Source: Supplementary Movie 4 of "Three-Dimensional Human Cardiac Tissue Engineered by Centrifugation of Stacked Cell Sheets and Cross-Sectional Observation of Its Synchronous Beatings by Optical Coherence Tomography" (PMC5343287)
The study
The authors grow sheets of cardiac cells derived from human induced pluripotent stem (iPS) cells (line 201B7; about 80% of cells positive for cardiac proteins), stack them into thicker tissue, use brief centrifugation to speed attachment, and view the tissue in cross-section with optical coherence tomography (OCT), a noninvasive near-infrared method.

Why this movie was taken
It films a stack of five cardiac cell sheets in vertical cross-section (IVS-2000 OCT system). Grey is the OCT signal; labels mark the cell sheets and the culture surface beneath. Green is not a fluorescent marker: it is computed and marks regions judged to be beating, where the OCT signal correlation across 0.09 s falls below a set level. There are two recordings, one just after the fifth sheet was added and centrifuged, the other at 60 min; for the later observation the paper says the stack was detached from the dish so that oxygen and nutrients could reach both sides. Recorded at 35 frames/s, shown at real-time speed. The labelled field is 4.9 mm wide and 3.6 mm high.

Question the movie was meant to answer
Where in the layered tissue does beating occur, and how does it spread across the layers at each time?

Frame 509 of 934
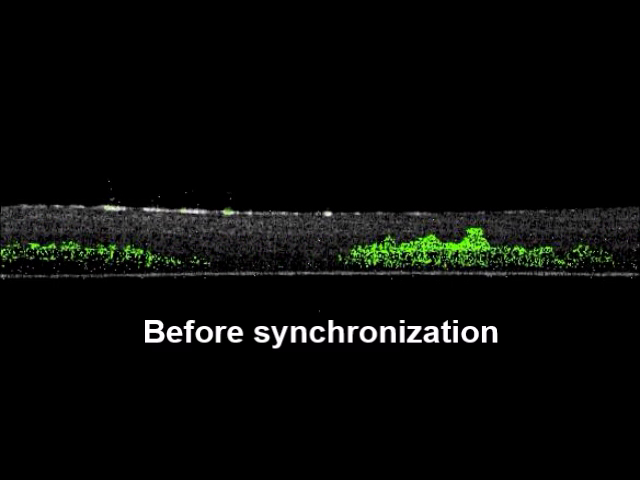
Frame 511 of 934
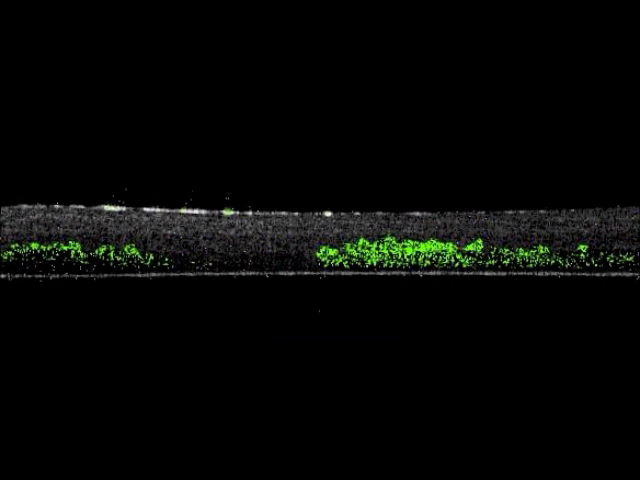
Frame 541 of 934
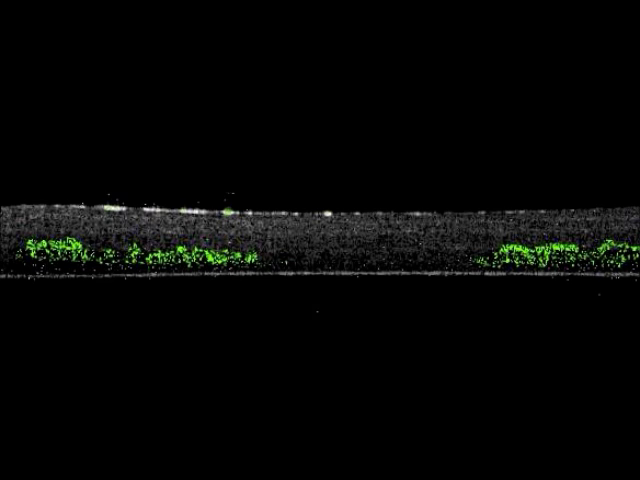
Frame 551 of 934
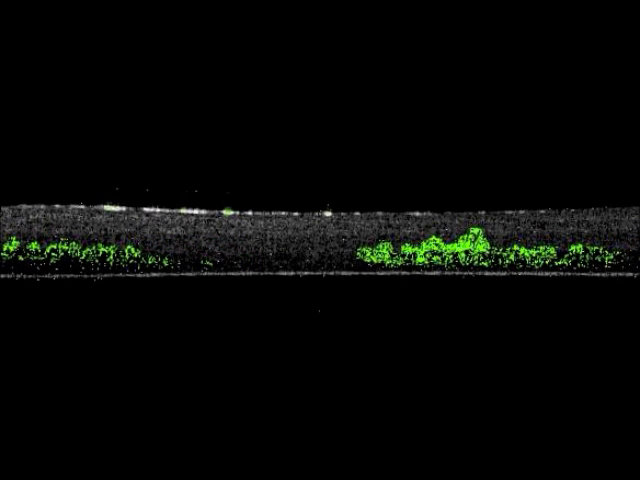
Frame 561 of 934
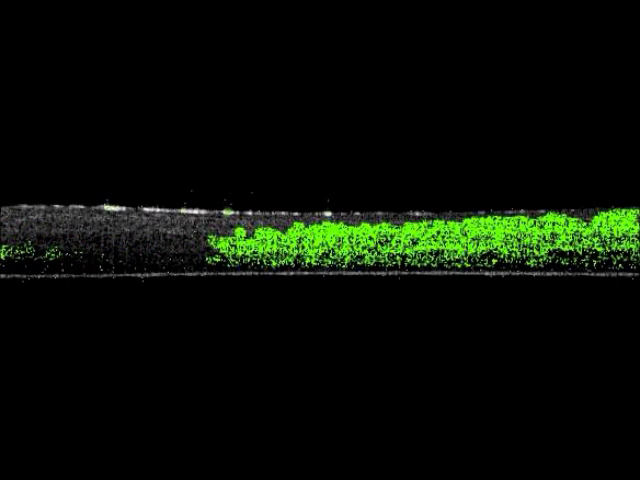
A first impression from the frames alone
The outermost cells stay nearly still even when the upper sheets join, yet this surface layer leads the beat at 60 min. Seen: in all three upper-joining beats (436, 561, 641), motion stops short of the free surface over much of the section. A quiet strip roughly 0.05-0.1 mm thick remains; it thins or vanishes toward the wave-entry flank. The stack is about 0.47 mm thick, so the strip is close to one sheet. At 60 min the first motion of a beat lies at the surface (703, 845). Inference: the sheet added last may be silent, uncoupled or stunned just after centrifugation, then recover and become the leading layer. That would give two weak interfaces, one at mid-depth and one below the top sheet. Oxygen shortage is an unlikely cause, because the quiet cells are nearest the medium while the deepest cells beat. Bright static surface reflectors could also hold the correlation high and hide motion.

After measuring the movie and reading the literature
Quiet surface strip is probably largely a detection artefact
Just after five heart-cell sheets are stacked, the beating overlay stops short of the top surface, but such a gap is also left over beating tissue by the detection method itself, so the movie does not show that the top sheet is silent, nor does it rule out weaker motion there.

The first reader saw a grey strip under the free surface when the upper sheets joined the beat, and a surface start to the beat an hour later. Both are in the overlay. The strip appears in 3 of 3 upper beats, about 100 um thick at left and about 25 um at right, where the upper wave enters. At 60 min, at x 200-330, a depth of 5 px precedes 20 px by one time step in 6 of 7 beats with one tie; at x 60-200 there is no clear lead. The authors already mark this site as the initiation site in Figure 5(c-1).

Whether the strip is still tissue cannot be settled here. Green marks local correlation falling below an unpublished level over 0.09 s; raw OCT is not available and no label marks the fifth sheet. Those are the tests the silent-sheet claim needs.

Two results count against reading the strip as pure artefact. Tracking its exposed speckle gives shifts of about 0.24 px at most, less than the 0.7-2 px my masking model uses, although the tracker did find 0.46 px in one bin at 60 min. And the model falls short by up to 5 px in the first recording while overshooting by 2-4 px at 60 min.

Three results make masking the more likely main cause. Shifting quiet images sideways, surface included, and computing local correlation predicts a blind zone that follows the observed one across eight bins in both recordings (r 0.88 and 0.97 at the central setting). The first holds over 12 lateral settings; the second weakens at two, and axial shifts mostly fail. In the paper's single sheet, which beats just after centrifugation, green also avoids the faces beside the surface and the culture line, where the model keeps correlation high. At 60 min one bin has a surface strip that visibly shifts yet stays uncoloured (1 of 3 right-hand bins).

The strip also tapers rather than keeping one sheet's thickness, which fits a fifth sheet poorly. The beat does begin deep and reach the upper cells later in 2 of 3 early beats, with one tie, so weaker upper motion is a fair rival (25%). A silent fifth sheet stands at about 13%. Recovery of the same layer to lead is untested: the stack was detached before the later recording.

Conclusion, for this one stack: the overlay strip is real, masking is probably its main cause (about 60%), and the silent-then-leading top sheet is not supported, though a less active top layer is not excluded.

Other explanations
(a) Upper cells truly move less in these beats because the beat arrives from below and fades upward: about 25% as the main cause. FOR: deep-first onset in 2 of 3 beats with 1 tie; small tracked strip shift; positive residual over the model in the left half. AGAINST: most bins of beating tissue at 60 min and in Movie 2 also track near noise in their exposed strip, so small shift does not prove stillness. (b) The fifth sheet itself is silent, stunned or uncoupled: about 13%. FOR: strip about one sheet thick in 3 of 8 bins and the same residual. AGAINST: taper to 2-4 px instead of one constant sheet thickness; single and double sheets beat just after or at 15 min after centrifugation in the source paper. No label marks the fifth sheet. (c) That same layer then recovers and leads at 60 min: under 5%. The stack was detached and re-imaged, the sections cannot be matched, and the lead is one time step at one site.

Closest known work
PMC5343287 (source, opened): same data; reports occasional lower-to-upper transmission, synchrony within 60 min and the surface initiation site; does not mention the strip or masking. PMC5668641 (passages opened): nearest other paper, same group, same 90 ms correlation marker on single and double rat cardiac sheets that seemed to beat synchronously; no strip or boundary masking in the passages returned. PMC5965888 (passages opened): force of iPS cardiac sheets, no layer-resolved motion. What is left as new: only a caution about reading this overlay near bright surfaces.

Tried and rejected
Tracking as proof of stillness: a synthetic 0.5 px shift is recovered (0.55-0.67), but in beating tissue known from the overlay only 60-min bin 6 and Movie 2 bin 6 gave clear shifts, so it is only moderate evidence. Speckle correlation of the exposed strip: lower during upper beats at the far right (0.78 to 0.70), unchanged at left (0.99) where bright texture dominates. Column-wise brightness as the cause: rejected after detrending. Axial-shift model: mostly rejected. A check output was cut off before the last 60-min diagonal-shift settings. Splices: label cut near frame 511, static frames near 675; the three beats are distinct. Automatic thickness locked on a wrong row for Movie 2 before centrifugation, the right of Movie 3 and the 60-min stack; those values were not used.

